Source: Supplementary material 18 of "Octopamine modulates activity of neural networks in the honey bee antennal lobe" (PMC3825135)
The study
The authors image calcium in olfactory projection neurons of living forager honey bees (Apis mellifera carnica), before, during and after bathing the brain in octopamine, and also test the role of the octopamine receptor AmOA1.

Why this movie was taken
It shows example activity of the right antennal lobe with no odor given. Projection neurons were backfilled with Fura2-dextran; the 340/380 nm fluorescence ratio reports calcium. The coloured patches on black are most likely the identified glomeruli. Colour is false colour; in the paper's figure, red means higher and dark blue lower calcium, but no scale is shown here. A title card reads untreated ("pre"). The caption lists four phases: pretreatment, 1 mM octopamine, 10 mM octopamine and wash; the file probably shows them in turn with title cards, but this is unsure. Background activity was recorded at 4 Hz for 125 s per phase; the part shown, playback speed and spatial scale are not given.

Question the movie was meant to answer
How does calcium in the glomeruli behave without odor, and does it differ between treatment phases?

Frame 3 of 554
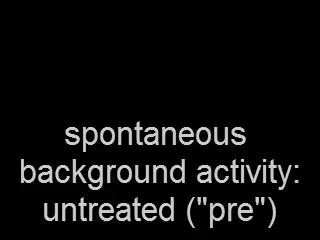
The antennal lobe is the bee's first olfactory relay. Axons of olfactory receptor neurons from the antenna end there in about 160 glomeruli, where they contact projection neurons and local interneurons, many of them inhibitory. Projection neurons carry the processed signal on to the mushroom bodies and lateral horn. Other work shows that these neurons are active even without odor: receptor neurons release transmitter spontaneously, probably acting mainly through nicotinic acetylcholine receptors, and local inhibition shapes the result, so calcium in each glomerulus fluctuates. Because Fura2 was backfilled into projection neurons, the ratio should report calcium in their dendrites, a slow readout of spiking and synaptic input, rather than calcium in receptor terminals.

The experiment asks whether octopamine changes this resting activity. In the bee, octopamine is released by neurons such as VUMmx1, which signals sugar reward. AmOA1 can raise intracellular calcium and, in the antennal lobe, has been found largely on inhibitory interneurons, so bath octopamine could act on projection neurons directly or through altered inhibition.

For now, no neural tissue is visible. The title card announces only the untreated state, in which activity should reflect the network's own drive without odor or added octopamine; this baseline is still to be seen.

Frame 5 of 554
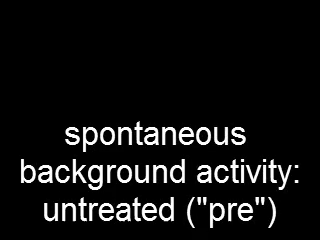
The antennal lobe is still not on view: the untreated title card stays up and only its lettering brightens, so this interval carries no calcium signal and says nothing yet about how the projection neurons behave at rest. The black field is an empty card and should not be read as silent glomeruli.

When the recording starts, the untreated lobe will set the reference for every later phase. Two properties matter: each glomerulus's resting calcium level, and how often and how strongly it departs from that level. They can change separately. A lasting shift in level could come from altered calcium entry, release from stores or clearance in projection neurons, whereas a change in the fluctuations would point more toward altered receptor-neuron drive or local inhibition. Neither can be judged from these frames.

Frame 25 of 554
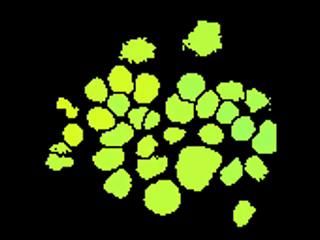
The untreated projection neurons now come into view, and all of the thirty or so mapped glomeruli read close to one common value on the display scale. Small differences remain: a group along one flank of the lobe reads slightly higher, several on the opposite flank slightly lower, and one lower glomerulus sits among the higher group. Glomeruli with different receptor-neuron drive, inhibition and background light would hardly share one raw Fura2 ratio, so the values are probably plotted as change from each glomerulus's own untreated level. If so, the lobe's true resting pattern is hidden, and these differences are momentary departures from rest or noise.

Each patch pools the dendrites of several projection neurons, so single cells cannot be followed, and the dark gaps are unmapped rather than silent. Whether the values fluctuate remains to be seen.

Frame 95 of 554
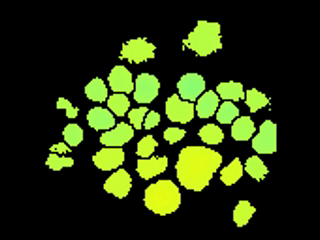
Without odor, calcium in the projection neurons keeps rising and falling, and different glomeruli do so at different times. The flank that began high has fallen. Glomeruli on the opposite flank rose together, stayed raised for part of the interval and then dropped back, so the earlier flank-to-flank difference was momentary. A patch lying outside the glomerular cluster followed that shared rise closely, however, so focus or ratio drift could supply part of it, alongside common input or a release from inhibition by local interneurons. Briefer peaks, as in one elongated glomerulus and one small inner one, were not copied by that patch and fit separate receptor-neuron drive. They could also arise within the projection neurons, since cultured locust projection neurons make calcium transients without a network (PMC8113283).

Toward the end, the two largest glomeruli and some lower neighbours climb gradually while that patch does not, which makes a common ratio drift a poor explanation, though local tissue movement remains possible. The excursions stay modest on the display scale, giving the untreated baseline for comparison.

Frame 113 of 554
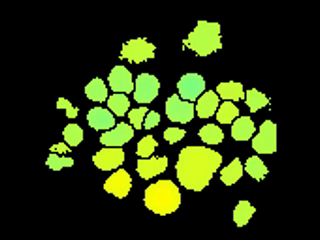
The untreated projection neurons keep fluctuating, and the lower group that had been climbing together now splits. Calcium in the largest glomerulus eases down, while its big round neighbour dips and then rises to its highest level of the interval, alongside a smaller glomerulus beside it. In the upper lobe, a notched glomerulus drifts down while the one touching it recovers from a low, holds for a few frames, sinks back and rises again at the end. Opposite changes in neighbours, with the upper outlying patches nearly steady, argue against a lobe-wide lamp or focus artefact and fit separate receptor-neuron drive. Lateral inhibition could also contribute, but these frames cannot show it.

The time courses differ too. The elongated glomerulus rises twice and falls back each time, possibly with bursts of spikes followed by calcium clearance, though each peak is brief enough that noise remains possible. Several lower glomeruli stay above most upper ones throughout, so some difference in level outlasts the faster fluctuations, perhaps from slowly changing excitatory drive.

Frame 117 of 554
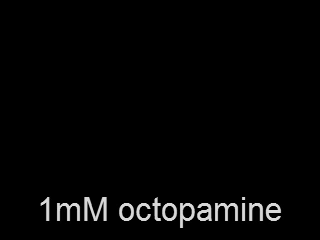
The untreated recording ends with projection-neuron calcium levelling out across the lobe. The large round glomerulus and its smaller lower neighbour drop from their peak to about the common level, the largest glomerulus eases down too, and two low upper glomeruli rise. This weakens my earlier idea of a lasting difference in level, since the lower group's lead has nearly gone. A shared loss of drive or renewed local inhibition could lower several neighbours together, but the change rests on one final time point, and so fast a fall could be noise or slight movement.

The card now announces 1 mM octopamine; no treated tissue is visible yet. Unlike local release from VUMmx1, the bath should reach the whole lobe, though the concentration at receptors after diffusion is unknown. If it acts through AmOA1 on inhibitory interneurons, shared fluctuations could change; direct action on projection neurons could instead shift their resting calcium. The baseline's own variability means only a sustained difference would be convincing.

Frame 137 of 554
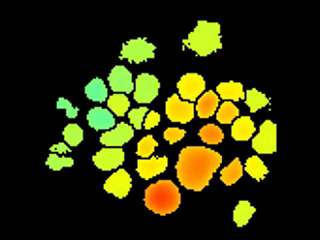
Under 1 mM octopamine, most projection-neuron glomeruli read above their untreated level, and they differ far more than before. The big round glomerulus is highest, with the largest glomerulus and several above it also raised, while a cluster on the opposite flank has fallen below its untreated level. The spread between glomeruli is several times that typical of the untreated lobe. Stronger shared drive on one side, with altered inhibition on the other if octopamine acts on interneurons through AmOA1, could produce it. The outlying patches stay near their untreated level, so a uniform ratio shift explains the pattern poorly, though tilt or movement during bath exchange could.

High glomeruli are highest at the centre and low ones lowest there, and both approach the untreated value at their rims. Spatial smoothing toward zero change would explain this better than dendrite layout. The map therefore probably shows change from the untreated state, so the highest glomerulus is the one that has risen most, not necessarily the one with most calcium.

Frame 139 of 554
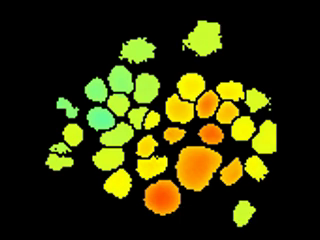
Under 1 mM octopamine, the projection neurons hold the same uneven calcium pattern: the big round glomerulus, the largest one and those above it stay high, and the cluster on the opposite flank stays low. This persistence makes single-sample noise an unlikely cause of the wide spread. It fits slow calcium clearance and continuing drive shared by neighbouring glomeruli, perhaps with changed local inhibition. A slight tilt or drift of the brain during bath exchange could also split the lobe into a high and a low side.

Within that pattern the changes are small. The big round glomerulus eases slightly, while a small round one at the edge of the low flank rises, too briefly to separate from noise. The interval is too short to attribute the pattern to octopamine, since untreated glomeruli also stayed raised together for a time.

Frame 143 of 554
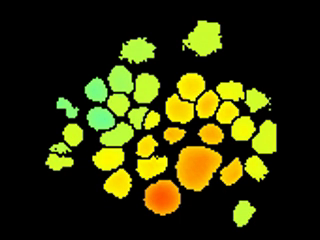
Under 1 mM octopamine, projection-neuron calcium relaxes in part of the raised group while the rest holds. The small oval glomerulus just above the largest one falls quickly at first and then levels off, still above mid-scale. Another oval glomerulus higher up follows a similar course, and its lower neighbour on the outer side declines more gradually. A brief drop in spiking or input, followed by calcium clearance, would give this shape, though any temporal smoothing of the data could also turn noise into a graded fall.

The big round and largest glomeruli stay high, and two glomeruli along the lower edge of the opposite flank rise modestly. Such mixed directions suggest that separate glomerular drive continues under the drug, and a simple tilt does not readily explain them. The high and low sides otherwise persist, so slow drift could still underlie that broader split, and nothing here yet distinguishes octopamine's action from spontaneous activity.

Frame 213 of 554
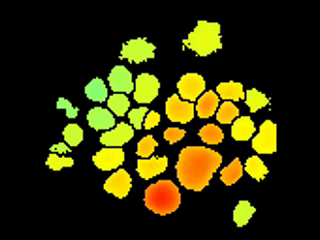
Under 1 mM octopamine, projection-neuron calcium now shows two timescales: a lasting difference between glomeruli, with faster fluctuations on top. The big round glomerulus climbs and stays the highest, the largest one holds steadily high, and the cluster on the opposite flank stays low. This split has lasted for most of the phase seen so far, whereas the untreated flank difference came and went, so an ordinary spontaneous excursion looks less likely. A changed balance of drive and inhibition could sustain it, but so could tissue displacement during bath exchange.

Meanwhile the oval glomerulus in the upper raised group and several neighbours toward the outer edge fall, recover, fall again and end raised, largely together. The nearest outlying patch follows much of their slow course, so regional ratio or focus drift may carry it. Faster changes also covary more within this group than with the rest of the lobe, and one outer glomerulus rises abruptly late on. These fit common input, or local interneurons inhibiting the set together, better than lamp flicker. Octopamine has not abolished spontaneous fluctuations.

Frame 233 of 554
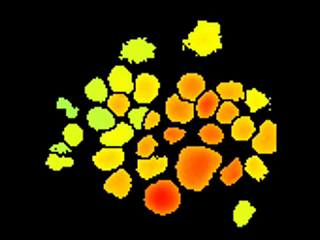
Under 1 mM octopamine, calcium drifts upward in nearly all projection-neuron glomeruli, on both the raised and the low side, until almost every one stands above its untreated level. The rise is uneven. The oval glomerulus in the upper raised group changes little at first, then jumps late, approaching the big round one, which itself gains little. Within the low flank, a small round inner glomerulus climbs in steps from below most of the raised group to level with many of them, while a neighbour dips briefly and recovers.

The low cluster is therefore less fixed than I suggested, and a simple tilt, which should push the two sides apart, does not explain a rise on both. Broader excitatory drive or weaker inhibition could raise many glomeruli, with local drive setting each one's timing. But all three outlying patches rise about as much as a typical glomerulus, so slow ratio drift, a focus change or scattered light could account for most of the shared part. The late, local jumps are the better evidence for changed neuronal activity. Attribution to octopamine still needs comparison with the later phases.

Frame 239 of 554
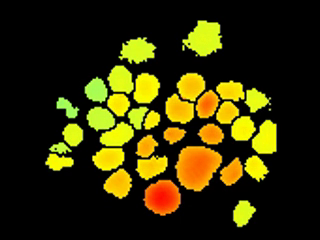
Under 1 mM octopamine, the broad calcium rise partly reverses, so it behaves more like a slow, shared fluctuation than a continuing drug-driven climb. Several glomeruli of the raised upper and outer group decline, but in sequence: the outermost drops first and fairly abruptly, while its round neighbour holds up for a while before falling. On the low flank, an upper glomerulus sinks gradually, and the small inner one flickers and ends lower, though still above where its climb began. Staggered timing suggests that a shared loss of drive, or renewed inhibition, is modified by each glomerulus's own input.

The big round glomerulus stays highest and the largest one eases only slightly, so the lasting difference between glomeruli outlives this decline. A steady one-way ratio drift no longer fits, but the outlying patch beside the raised group falls about as much as the glomeruli do, so a focus or background change that turns around could still carry the shared part. It would explain the sequence of falls less readily.

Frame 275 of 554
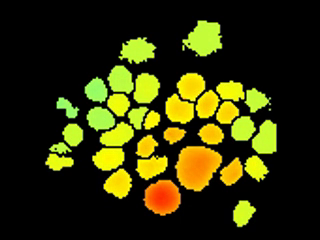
Under 1 mM octopamine, calcium in the projection neurons keeps falling across most of the lobe while the ranking of the glomeruli largely survives: the big round one stays highest, easing only toward the end, and the low flank stays low. A gradual loss of shared excitatory drive, or increasing inhibition, could lower many glomeruli without erasing their individual differences.

The decline is not smooth everywhere. The oval glomerulus in the upper raised group loses its late jump, partly rebounds, then sinks to its neighbours' level. The one on its outer side first rises, drops well after that, and recovers partly at the end. The outer round glomerulus holds longer and peaks once briefly before falling. These different time courses fit continuing local drive, so spontaneous fluctuation persists under the drug.

All three outlying patches fall too, so slow ratio drift or a focus change may account for the shared decline, though not readily for the separate rebounds.

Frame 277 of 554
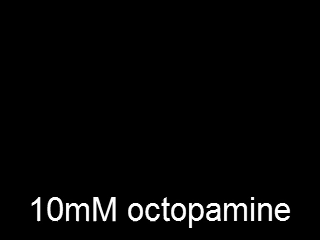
The 1 mM octopamine recording closes with projection-neuron calcium falling in most glomeruli in a single step, most sharply in the big round one, which still ranks among the highest. A small inner glomerulus of the low flank also drops to its neighbours' level, whereas a few others, including the oval one in the upper raised group, hold or rise slightly. The outlying patches drop by as much as a typical glomerulus, so the shared part of this step is more likely a change in the image, or filtering at the end of the record, than a brief loss of drive. The untreated phase also ended with an abrupt final fall. The lasting split between the raised group and the low flank survives the step.

The card now announces 10 mM octopamine, with no tissue visible yet. So high a dose might recruit lower-affinity amine receptors besides AmOA1. A wider or reorganised split would suggest a dose effect, though elapsed time and drift also increase with each phase.

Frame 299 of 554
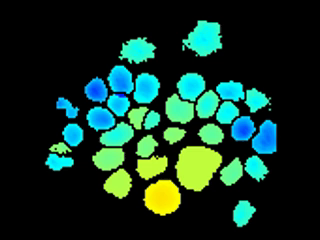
Under 10 mM octopamine, projection-neuron calcium is lower across almost the whole lobe. Nearly every glomerulus reads well below its untreated level, by roughly a sixth of the display range on average, although most stood above that level under 1 mM. Stronger inhibition through AmOA1-bearing interneurons, weaker receptor-neuron drive or faster calcium extrusion could lower it. The rims of the patches still approach the untreated value, so the display's zero appears unchanged. But the three outlying patches have fallen about as far, so bleaching, background light or a focus shift at the exchange could account for much of the shared drop.

The fall is uneven. The big round glomerulus remains slightly above its untreated level, and the largest one and a lower neighbour stay near theirs. The familiar low cluster has fallen furthest, together with an outer round glomerulus and its outermost neighbour across the lobe, which belonged to the side raised under 1 mM. A simple sideways tilt explains two low flanks poorly, but focus change across the curved lobe could. This is one time point, and those outer glomeruli were already falling late under 1 mM, so a dose effect is unproven.

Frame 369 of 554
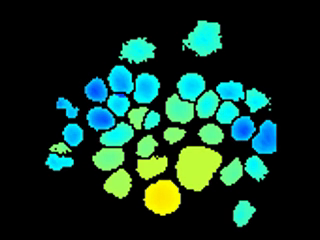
Under 10 mM octopamine, the lowered calcium pattern stays almost fixed and the projection neurons' spontaneous fluctuations become small. In a typical glomerulus the fast fluctuations are a little over half their size before treatment or at 1 mM, and the slow lobe-wide swell seen at 1 mM is absent. The big round glomerulus remains highest and both flanks stay low.

The lobe is not wholly quiet. The outer round glomerulus, among the lowest, jumps briefly near frames 313, 361 and 368, by up to a tenth of the display range, while most of the lobe stays level. These could be spike bursts followed by clearance, though each lasts about one frame and movement or noise remains possible.

Steadier receptor-neuron drive, or stronger inhibition through AmOA1-bearing interneurons, could keep firing low or more even. A widened display range is unlikely, because the untreated zero keeps its place on the scale. A nonspecific effect of so high a dose or declining health is possible, although a companion recording of this lobe under 10 mM shows many glomeruli still responding to 1-nonanol. Recovery of fluctuations in the wash would support a drug effect.

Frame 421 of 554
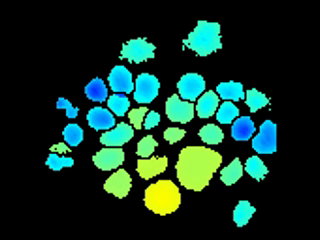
Under 10 mM octopamine, the projection neurons stay in the quiet state of the previous stretch, with a slow decline added. Calcium eases in about a dozen glomeruli, most clearly in the oval one above the largest glomerulus and in several along the lower edge of the familiar low flank, and less in the largest and the big round one, which still ranks highest. None rises lastingly. A gradual loss of tonic excitation, or slow recovery of calcium through pumping and extrusion, would suit this pace better than a brief change in firing. The lowermost outlying patch also ends slightly lower but wavers, while the upper ones stay steady, so slow local drift of focus remains possible.

One clearer event interrupts the quiet. Near frames 373 and 374, the oval glomerulus of the upper group rises and falls back within a few frames while most others hold level. Its graded course makes a single-sample error less likely, and a short burst of spikes is one possible cause. The damping therefore persists without complete silence, though its cause remains open until the wash.

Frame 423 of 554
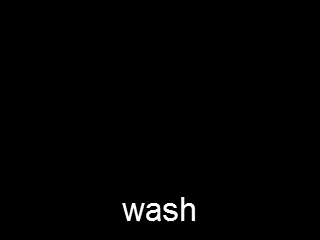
The 10 mM octopamine recording ends with projection neurons still in the quiet state. The big round glomerulus stays highest, the low flanks stay low, and several upper glomeruli ease only slightly. The two earlier phases closed with a clear final step and this one does not. An artefact at the end of each record would scale with the fluctuations, so its absence here neither excludes that explanation nor favours a loss of drive.

The card now announces the wash, with no tissue visible yet. Octopamine must first diffuse out of the neuropil and leave its receptors. Any second-messenger and phosphorylation changes triggered through AmOA1 or other amine receptors must then decay, so recovery could lag well behind the bath exchange. Returning staggered fluctuations would argue for a reversible drug effect over declining health. Continued quiet would be ambiguous, because incomplete washout, lasting modulation and rundown would look alike.

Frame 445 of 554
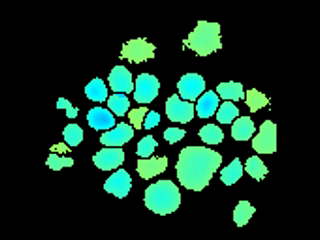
Early in the wash, the projection-neuron levels have drawn together: every glomerulus reads below its untreated level, and the spread between them is less than half that at 10 mM. Both low flanks have risen part of the way back, most clearly the outer round glomerulus and its outermost neighbour. The lower centre has moved the other way. The big round glomerulus has lost the top rank it held through both octopamine phases and now lies slightly below the largest one. The lowest values include an oval glomerulus of the familiar low flank and the oval one in the upper group that was raised under 1 mM.

Falling octopamine could release the flanks from inhibition while the centre loses excitation, but this is a guess. The outlying patches have also climbed about halfway back, so a shared change in focus or background during the exchange may explain part of the flanks' rise, though not the fall in the centre. The untreated zero still seems to hold, so the low values mean a net fall in the ratio since the start. One time point cannot show whether fluctuations have returned, so reversal of the damping remains untested.

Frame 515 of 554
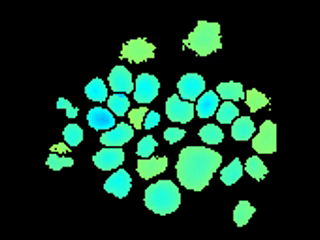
During the wash, projection-neuron calcium stays almost unchanged. The oval glomerulus of the familiar low flank and the one in the upper group remain among the lowest, and the big round glomerulus stays slightly below the largest. The wavering that remains is about a third of the untreated size in a typical glomerulus, smaller still than at 10 mM, and even the brief local jumps of that phase are absent. The low values are a sustained offset below the untreated level within this phase.

The zero of the display has not moved, so a change of scale is an unlikely cause. These neurons are probably receiving little varying drive, or firing too little or too evenly to move calcium visibly. So low a floor also suggests that most of the larger flicker before treatment was not camera noise, unless imaging conditions changed. Octopamine still in the neuropil, lasting modulation downstream of its receptors, or declining health could all explain the quiet; a readily reversible effect is not supported so far. Tissue shift at the exchange could explain the new level pattern without any change in firing, but less readily the loss of fluctuations.

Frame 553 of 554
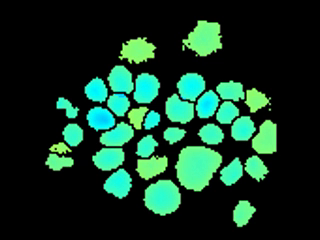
The projection neurons remain quiet to the end of the wash: every glomerulus stays below its untreated level, with the two oval glomeruli still among the lowest and the largest still just above the big round one. No glomerulus changes by more than flicker, so varying receptor-neuron drive is not visibly moving calcium here.

Across the movie, fluctuations of similar size before treatment and under 1 mM octopamine shrank at 10 mM and shrank further in the wash shown. Levels rose in most glomeruli at 1 mM, fell below the untreated value at 10 mM and stayed below it. Strong inhibition, perhaps recruited through AmOA1-bearing interneurons and outlasting the bath, is one possible cause; residual drug, slow rundown or a ratio drift shared with the outlying patches are others. The cells are not dead: in a companion recording of this lobe labelled as washed out, 1-nonanol raises calcium strongly, most of all in the big round glomerulus. Failure to respond is therefore not the reason for the quiet. Because the phases ran in a fixed order in one lobe, a drug effect still needs an untreated time control, repeated animals and an AmOA1 block.

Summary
Receptor neurons excite projection neurons in each glomerulus without odor, while local interneurons inhibit them and couple glomeruli. The Fura2 ratio should follow the projection neurons' slow calcium. Values appear to be plotted as change from the untreated level, with one zero for all phases, so the true resting pattern is hidden. Playback speed is unknown, so times are frame numbers.

Untreated (frames 24–114), glomeruli wandered around one common level, some neighbours together and others in opposite directions. Under 1 mM octopamine (136–276), most rose above that level while one flank fell below it at first, with the big round glomerulus highest; a broad swell peaked near 233. Under 10 mM (299–422), nearly all fell well below the untreated level and fluctuations shrank, with only a few brief jumps and a slow late decline. In the wash (445–553), all stayed below the untreated level, the differences narrowed and fluctuations shrank further. Altered inhibition through AmOA1-bearing interneurons, which other work locates on GABA neurons (PMC3807565), is one possible cause.

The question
The movie answers this partly. Without odor, calcium fluctuates with both shared and separate timing among glomeruli. It differs between phases in level and in movement. On the display scale (0 to 1), the average glomerulus reads about 0.58 untreated, 0.65 at 1 mM, 0.41 at 10 mM and 0.43 in the wash. Fast fluctuations are similar untreated and at 1 mM, then about 0.56 of the untreated size at 10 mM and 0.34 in the wash.

The movie does not establish that octopamine caused these differences. It shows one lobe, a fixed order and no time control. Fluctuations did not recover, and levels only partly: the flanks rose while the centre fell. A changed zero is unlikely, but the outlying patches share the 1 mM swell and much of the 10 mM fall, so focus, bleaching or background may contribute. Companion odor recordings of this lobe still show 1-nonanol responses at 10 mM and after wash, so lost responsiveness does not explain the quiet. Fluctuations before the odor at 10 mM are not small relative to the response there, but those recordings have their own scales.

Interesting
1. Neighbouring upper and outer glomeruli covary in their fast fluctuations under 1 mM (143–275) more than with the rest of the lobe, and declined in sequence (233–239). Shared interneurons, modified by local drive, could link them. Confidence is moderate for the grouping and low for the mechanism, since an outlying patch follows the slow part. Movement-corrected correlations, then blocking GABA receptors or cutting the antennal nerve, would test it.

2. At 10 mM the lobe was quiet, yet an outer round glomerulus jumped near 313, 361 and 368, and an upper oval one near 373–374. Some local bursting may survive a lobe-wide damping. Confidence is moderate for the events and low for spiking. Simultaneous recording of projection-neuron spikes would test it.

3. The levels changed differently across the lobe: the flanks fell most at 10 mM and partly recovered in the wash, while the big round glomerulus kept its lead until the wash and then fell. Glomeruli may differ in octopamine sensitivity. Confidence is low, because focus may have changed at each exchange. Repeated animals, vehicle exchanges, a randomised dose and AmOA1 block would test it.

